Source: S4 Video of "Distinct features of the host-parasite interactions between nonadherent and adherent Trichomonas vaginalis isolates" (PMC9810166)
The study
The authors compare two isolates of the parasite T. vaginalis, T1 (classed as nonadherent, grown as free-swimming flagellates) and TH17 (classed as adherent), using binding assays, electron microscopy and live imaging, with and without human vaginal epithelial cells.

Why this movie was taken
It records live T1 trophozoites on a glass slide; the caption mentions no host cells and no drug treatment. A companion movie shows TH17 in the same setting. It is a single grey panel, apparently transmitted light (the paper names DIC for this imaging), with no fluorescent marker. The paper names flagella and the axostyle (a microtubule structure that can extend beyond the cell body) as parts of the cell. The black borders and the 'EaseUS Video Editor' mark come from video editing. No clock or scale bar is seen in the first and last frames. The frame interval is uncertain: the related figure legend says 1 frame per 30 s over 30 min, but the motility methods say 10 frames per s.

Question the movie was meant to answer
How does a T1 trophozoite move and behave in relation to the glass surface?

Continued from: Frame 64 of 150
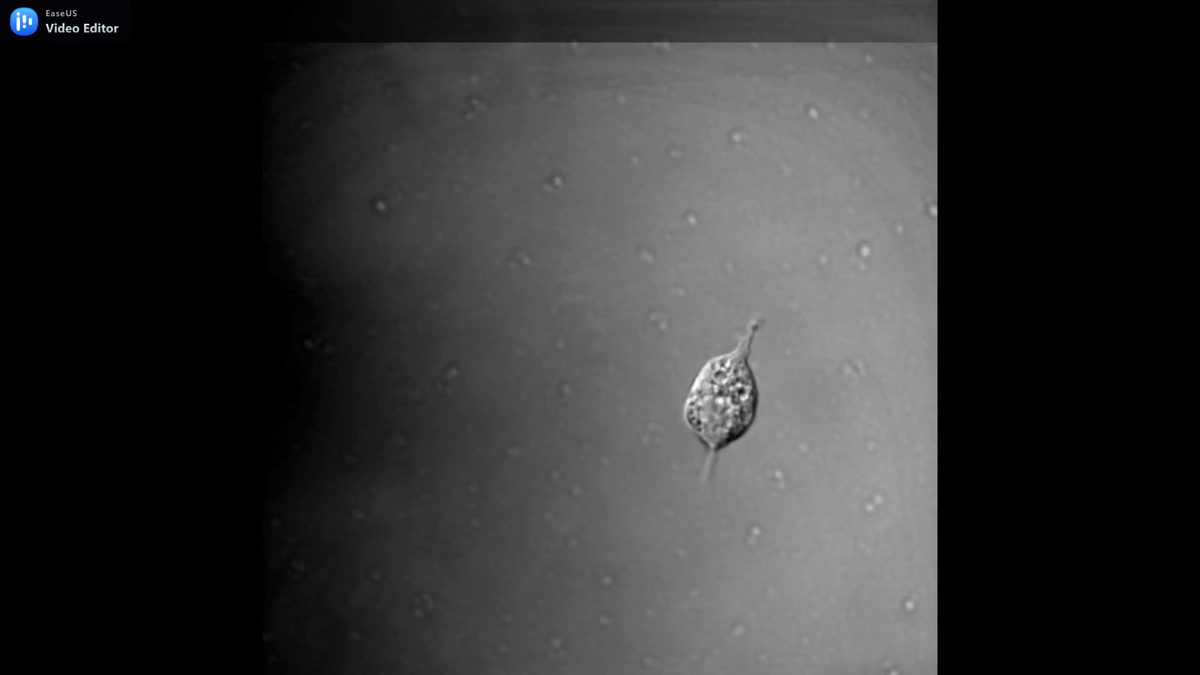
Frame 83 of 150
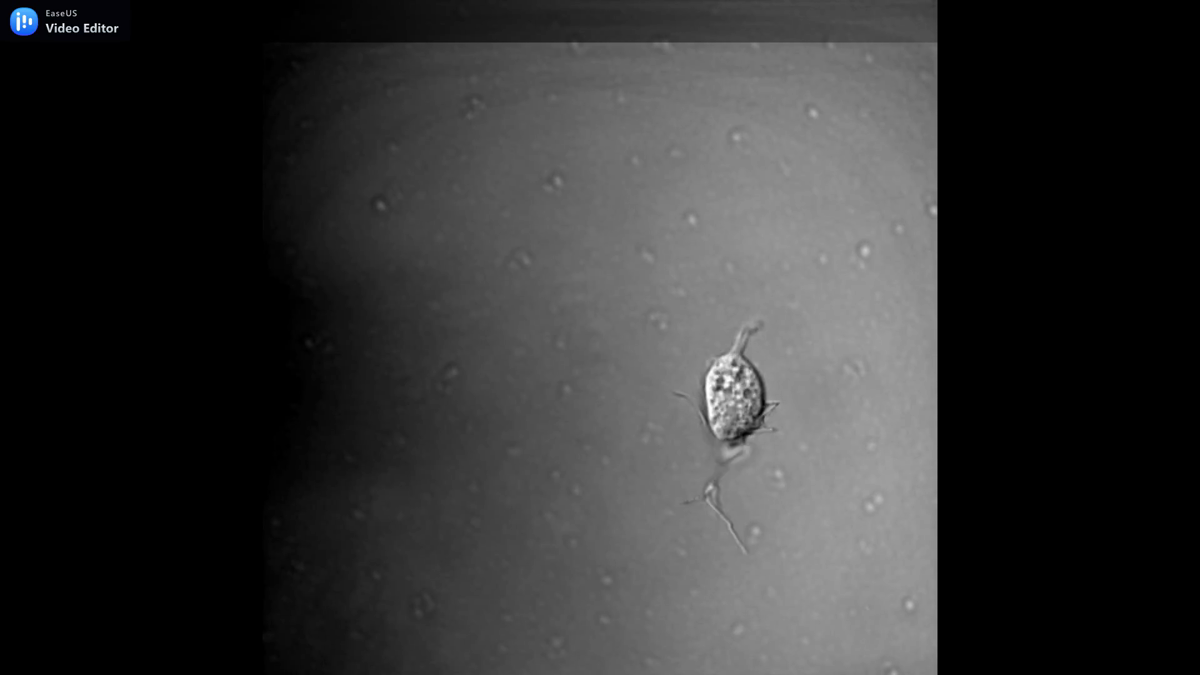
The T1 trophozoite stays anchored by its rear tip while a row of short spikes appears along one front flank and its flagella spread from one bundle into several strands. The bundle first fades from focus. A small bump then shows on a flank that had looked smooth, and becomes several spikes, some forked, each about a fifth of a body length. They are spaced along the flank, whereas anterior flagella share one origin, and some recur at much the same place while the long strands ahead change every time. This fits membrane projections or folds of the undulating membrane better than beating flagella. In other T. vaginalis isolates, filopodia and thinner cytonemes grow from the body and flagellar base (PMC12500116). New growth is possible, but rolling may simply have brought the row into view.

Strands now lie ahead and along the opposite flank, and a kinked, branching one reaches more than a body length forward. Several flagella crossing would explain it, although a thin protrusion or snagged debris remains possible.

The body becomes narrower without getting longer, which suggests rolling of a non-round cell. The stalk tip looks bent and frayed but keeps its place. No lamella spreads.

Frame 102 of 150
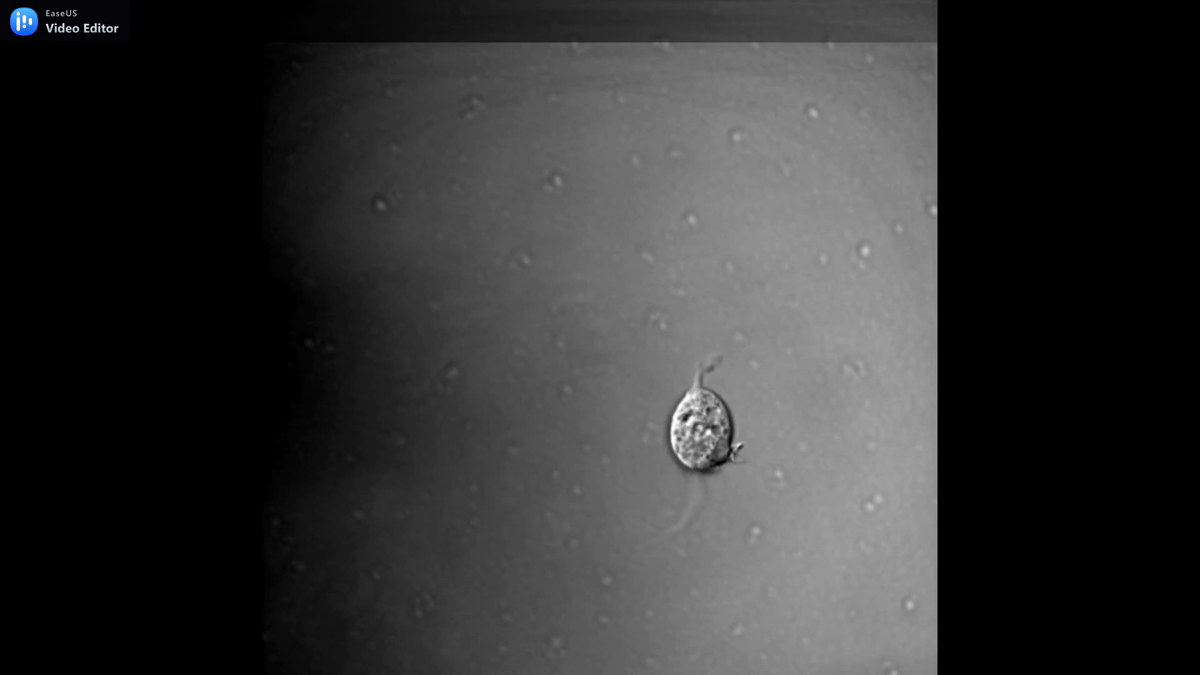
The T1 trophozoite's rear anchor slips. The stalk tip shifts in steps, ending a little over half a body length away among particles that stay put. The body first advances front-end first, then stays nearly in place while the stalk swings to and fro behind it. Flagellar pull is probably dragging a weak contact over the glass, or it is freeing the rear so the cell swims slowly; a hidden contact under the body could explain the later pivot, in which the tip moves and the body does not.

The long strand goes from ahead of the cell to one flank and forward again, behaving like a beating flagellum rather than a fixed protrusion or snagged debris. The short spikes stay on the opposite front flank and travel with the body, while the flagella keep changing; this again fits membrane projections or folds better than beating anterior flagella.

At the rear, a pointed spike now separates from a bent, knobbed thread. The spike may be the axostyle tip, and the thread drawn-out membrane or adhering material. The body stays compact, with no lamella.

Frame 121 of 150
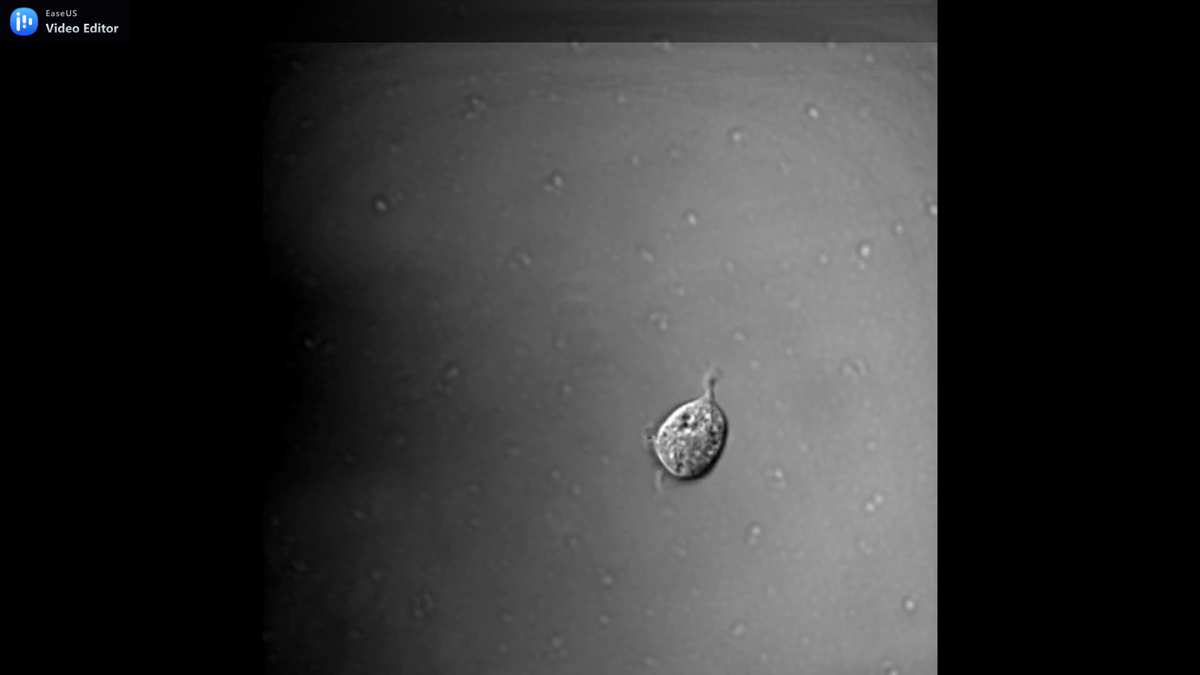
The T1 trophozoite rolls on its rear contact, then the contact slips again. The stalk tip stays near one spot while the front swings from one side of the stalk's line to the other. It then shifts about a fifth of a body length toward the front, together with the body, while the resting particles stay put. Flagellar pull probably drags a weak contact over the glass, although brief release and recapture would look similar.

The short spikes open into several points spaced along one front flank, then cross to the opposite flank as the granule pattern changes. This supports rolling about the long axis. Their spacing fits crests of the undulating membrane or short membrane projections better than anterior flagella, which share one origin. The long flagellum sharpens and curves ahead before fading, leaving a short strand.

The rear spike and thread now look like one frayed tip, so their separation may have been a matter of viewing angle. The body becomes straight-sided, then rounder, through tilting or mild deformation, without a lamella.

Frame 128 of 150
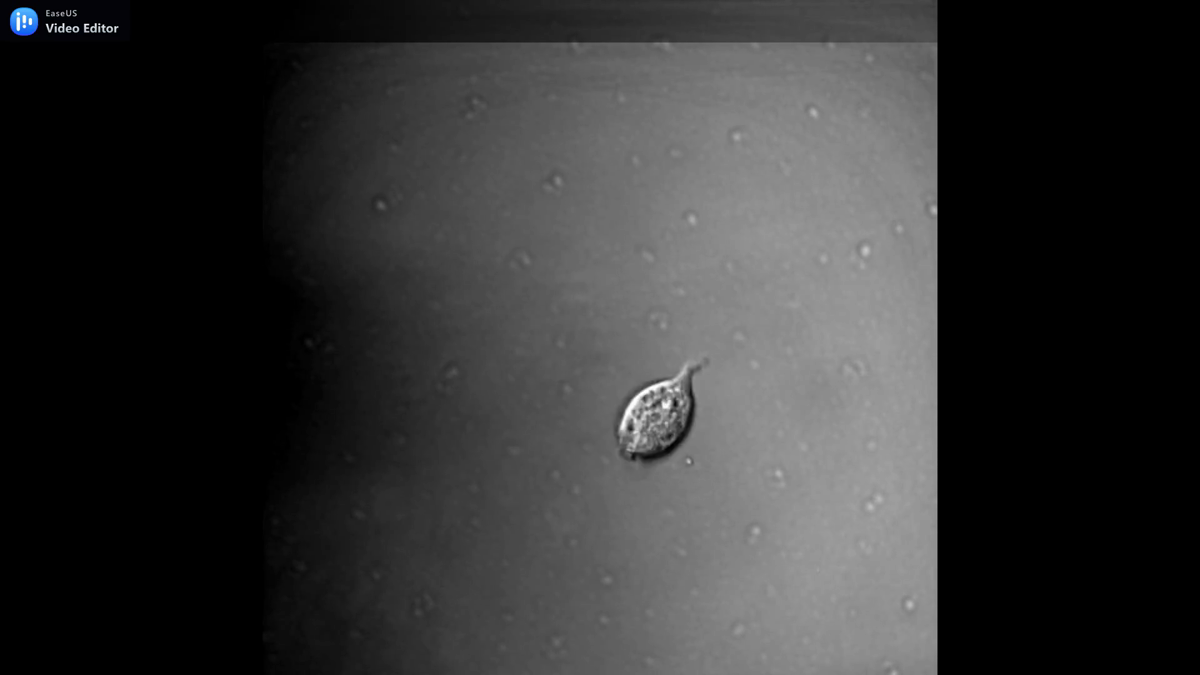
The T1 trophozoite tips up on its rear contact, then lowers itself again facing a new direction. The body shrinks to a small, rounded, defocused profile, lengthens while still blurred, and returns to focus as a slimmer pear swung to one side of its earlier position. The stalk tip moves only about a sixth of a body length, while the body's centre moves nearly half. This suggests pivoting on a contact that holds or slips slightly, although brief release and recapture remains possible. As in earlier tip-ups, recovery of length favours tilting over contraction.

Just beforehand, a long flagellum sweeps out ahead with a curled end, so flagellar beating probably drives the turn. The flank points draw together, and a small notched edge now lies at the front, perhaps the same structures seen from another side. The speck now beside the body could be a flagellar segment crossing focus or debris. The rear tapers smoothly into a bent, knobbed stalk, still without a lamella.

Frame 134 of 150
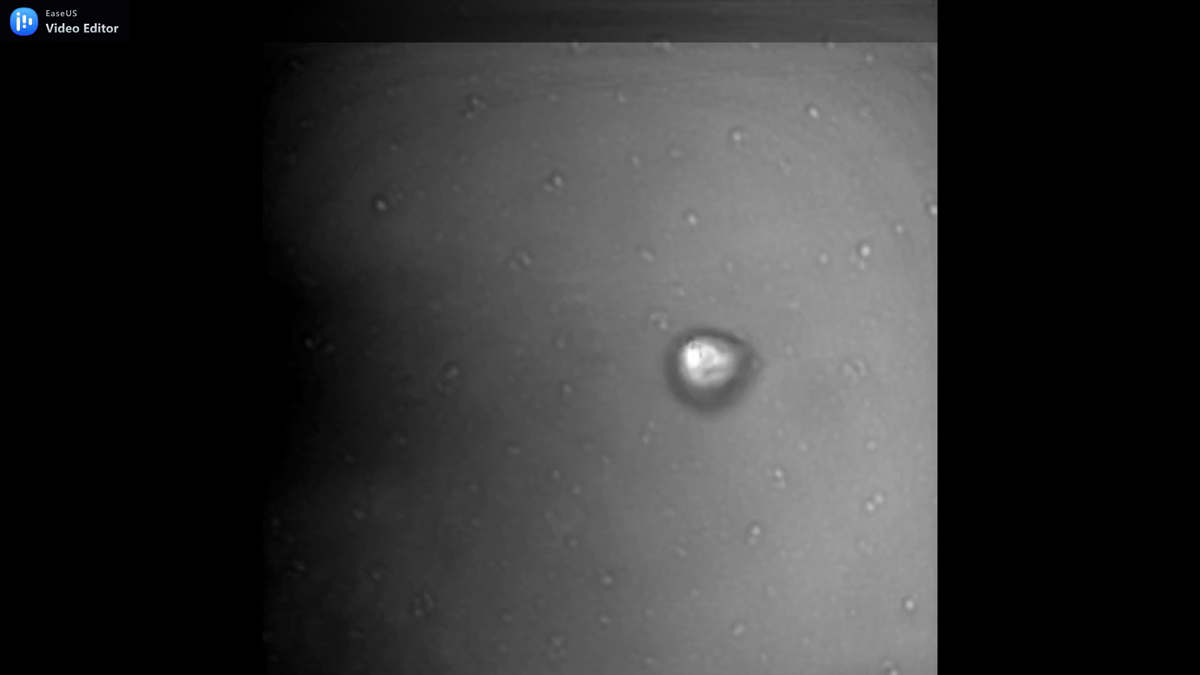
The T1 trophozoite probably rears up on its rear contact until it stands almost upright on the glass. The stalk tip first holds its spot while the body rolls through a broader profile to a slim pear, then shifts only slightly. In a single step the cell becomes a compact, strongly defocused profile centred almost exactly where the tip had been. The resting particles stay sharp, so the cell, not the focus, has moved. Pivoting on the tip explains this position well, but letting go and swimming off the glass would also fit, since the anchor is now hidden; the faint point at one side could be stalk or flagellum.

Just before the rise, a curved hook projects at the front and a faint strand reappears beside it, so flagellar beating probably supplies the lift. The hook may be a flagellar base or a membrane fold. The speck beside the body has gone, so it was not settled debris. No lamella spreads before the rise.

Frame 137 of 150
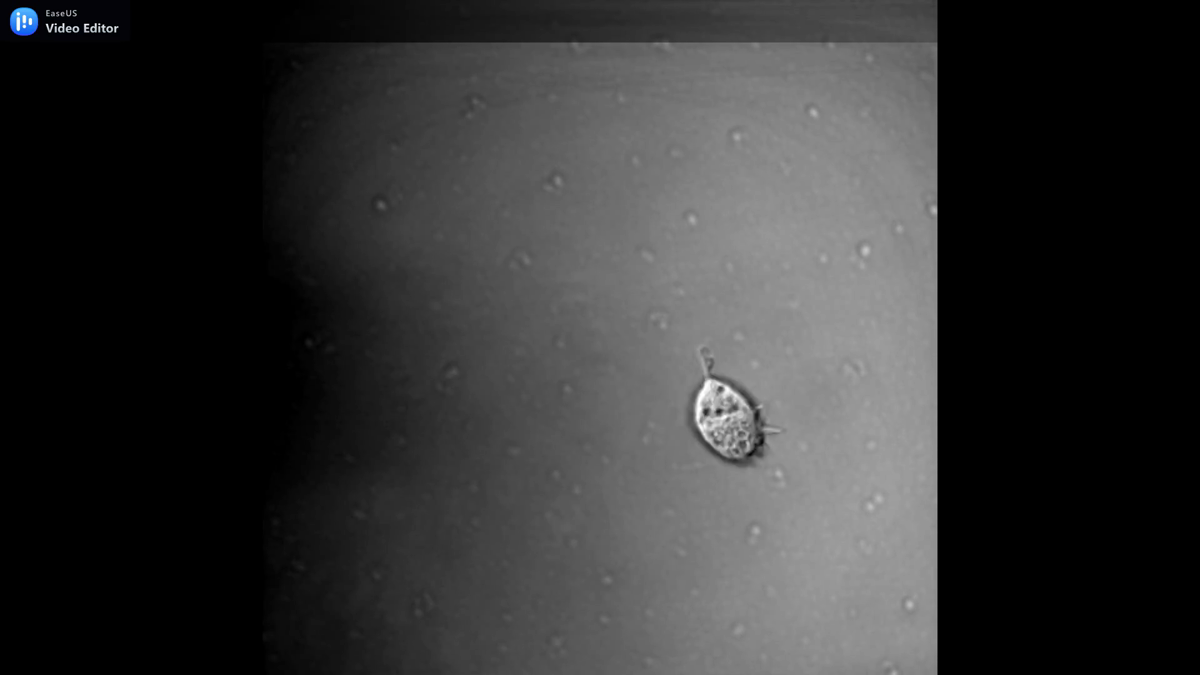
The T1 trophozoite comes down from its upright pose and swings on the same rear contact, which makes the alternative in my last note, that it had let go and swum off, much less likely. As the body returns to focus, the stalk tip reappears almost where the centre of the defocused profile had been, then barely shifts while the front swings roughly 45° across to the other side. The contact therefore probably held throughout the rear-up, although release and recapture at the same spot cannot be strictly excluded.

The body lengthens as its granules sharpen, again fitting tilting better than contraction. The stalk tip looks forked, then like a narrow loop, so it may be flexible membrane or attached material twisting at the end of the axostyle.

The points reappear along one front flank, now with a longer tapering spike that could be a membrane projection or a flagellar segment. A faint strand off the opposite flank is probably a beating flagellum. Still no lamella spreads.

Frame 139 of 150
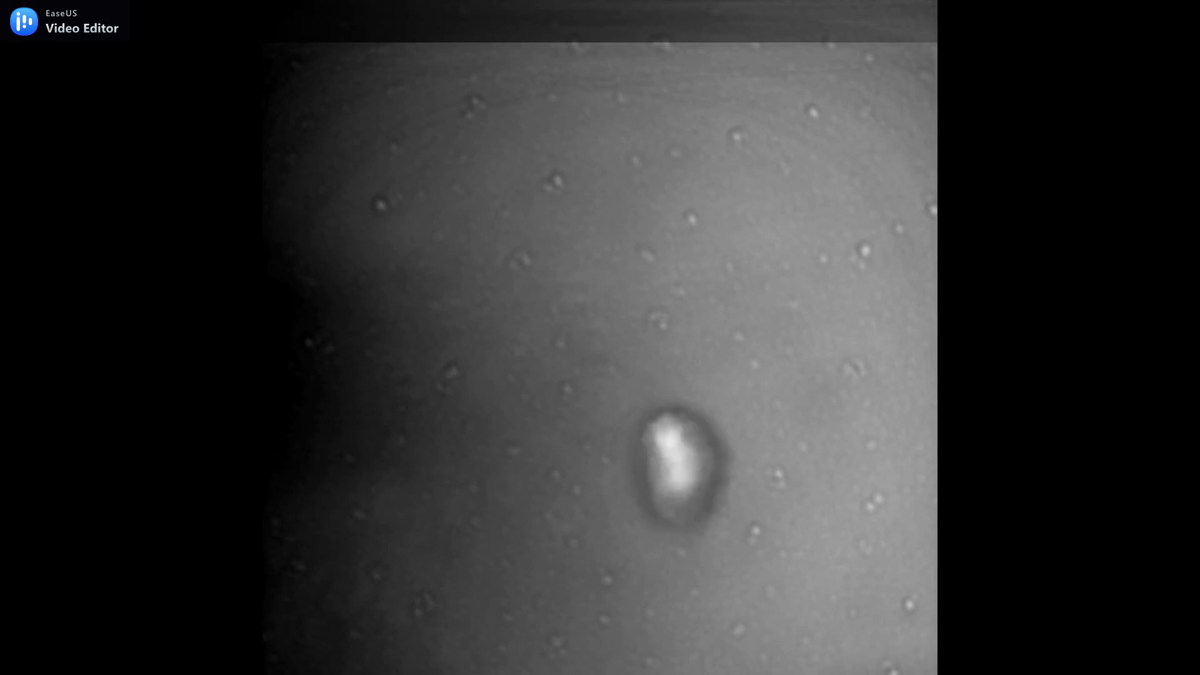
The T1 trophozoite probably lets go of the glass and lifts into the fluid. In one step the whole body goes out of focus while the resting particles stay sharp, and no stalk remains visible at the anchor spot. Its centre now lies a little over one body length from the old tip position, nearly twice as far as just before. A cell rearing up on a fixed anchor should bring its centre closer to the tip in our view, as the earlier upright pose did. This profile is also clearly elongated, so the cell is not standing end-on.

The distance alone does not prove release: when its stalk was longest, the tethered cell's centre already lay nearly one body length from its tip, so a stretched stalk or a short slip followed by tilting remains possible. If it has let go, flagellar pull probably broke the weak rear contact, although the flagella cannot be seen now. A different cell taking its place cannot be strictly excluded. The stillness just before is a repeated video frame. Release would mean that rear attachment has again proved temporary, with no lamella seen beforehand.

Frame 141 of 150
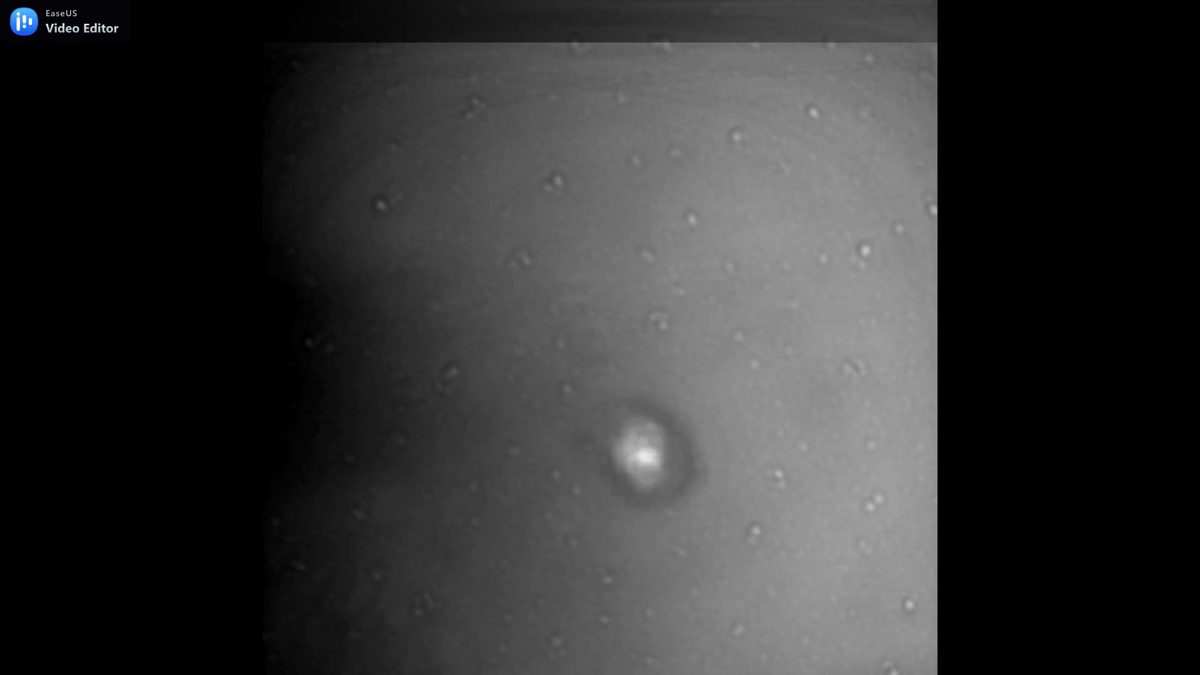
The T1 trophozoite probably turns in the fluid just above the glass, tipping toward an end-on pose. Its elongated profile becomes short and nearly round, while its centre shifts only about a quarter of a body length. The whole cell stays defocused and the resting particles stay sharp, so the body has not settled back onto the glass. As before, a change of viewing angle explains the shortening more simply than contraction, although some rounding could add to it.

This fits the release I suggested last time but does not prove it. The swimmers that passed earlier often covered a body length or more per step, whereas this cell hardly travels, so it may be tumbling on the spot or pivoting on a hidden new contact. The faint smudge beside it could be a blurred flagellum or the stalk. The identical view just before the turn is probably a repeated video frame, not a pause.

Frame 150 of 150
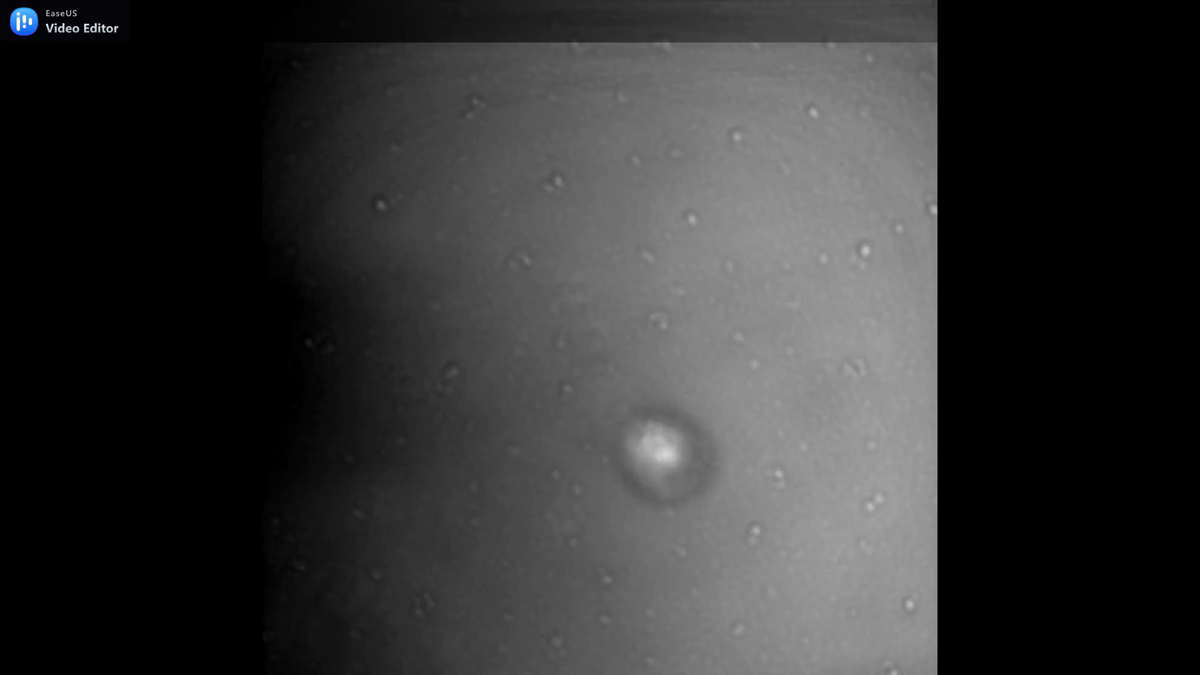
The T1 trophozoite keeps turning and tilting just above the glass without swimming away. Its round profile lengthens, swings through roughly a right angle into a pointed shape, turns diagonally, then becomes short and round again. Its centre stays within about half a body length, so it may be held by a hidden new tether or tumbling in place. It also reaches about 1.3 body lengths from the old anchor spot, farther than the tethered cell ever lay from its tip, which strengthens the case that the old contact was lost.

When the body is pointed, a pair of short wavy strands comes into sharp focus ahead of that tip, then disappears; later a faint thread extends from one pole. The strands are probably flagellar segments, perhaps one beating flagellum imaged twice. If so, the flagella dip to the level of the glass while the body lies out of focus, which counts somewhat against a rear tip stuck there. The thread could be flagellum or stalk. The last near-identical views are repeated video frames.

Over the movie, this T1 cell held the glass by its rear tip, pivoted, slipped and let go at least once, probably under flagellar pull. No spreading lamella was seen, so its contact looks weak and reversible rather than amoeboid, in this one cell.

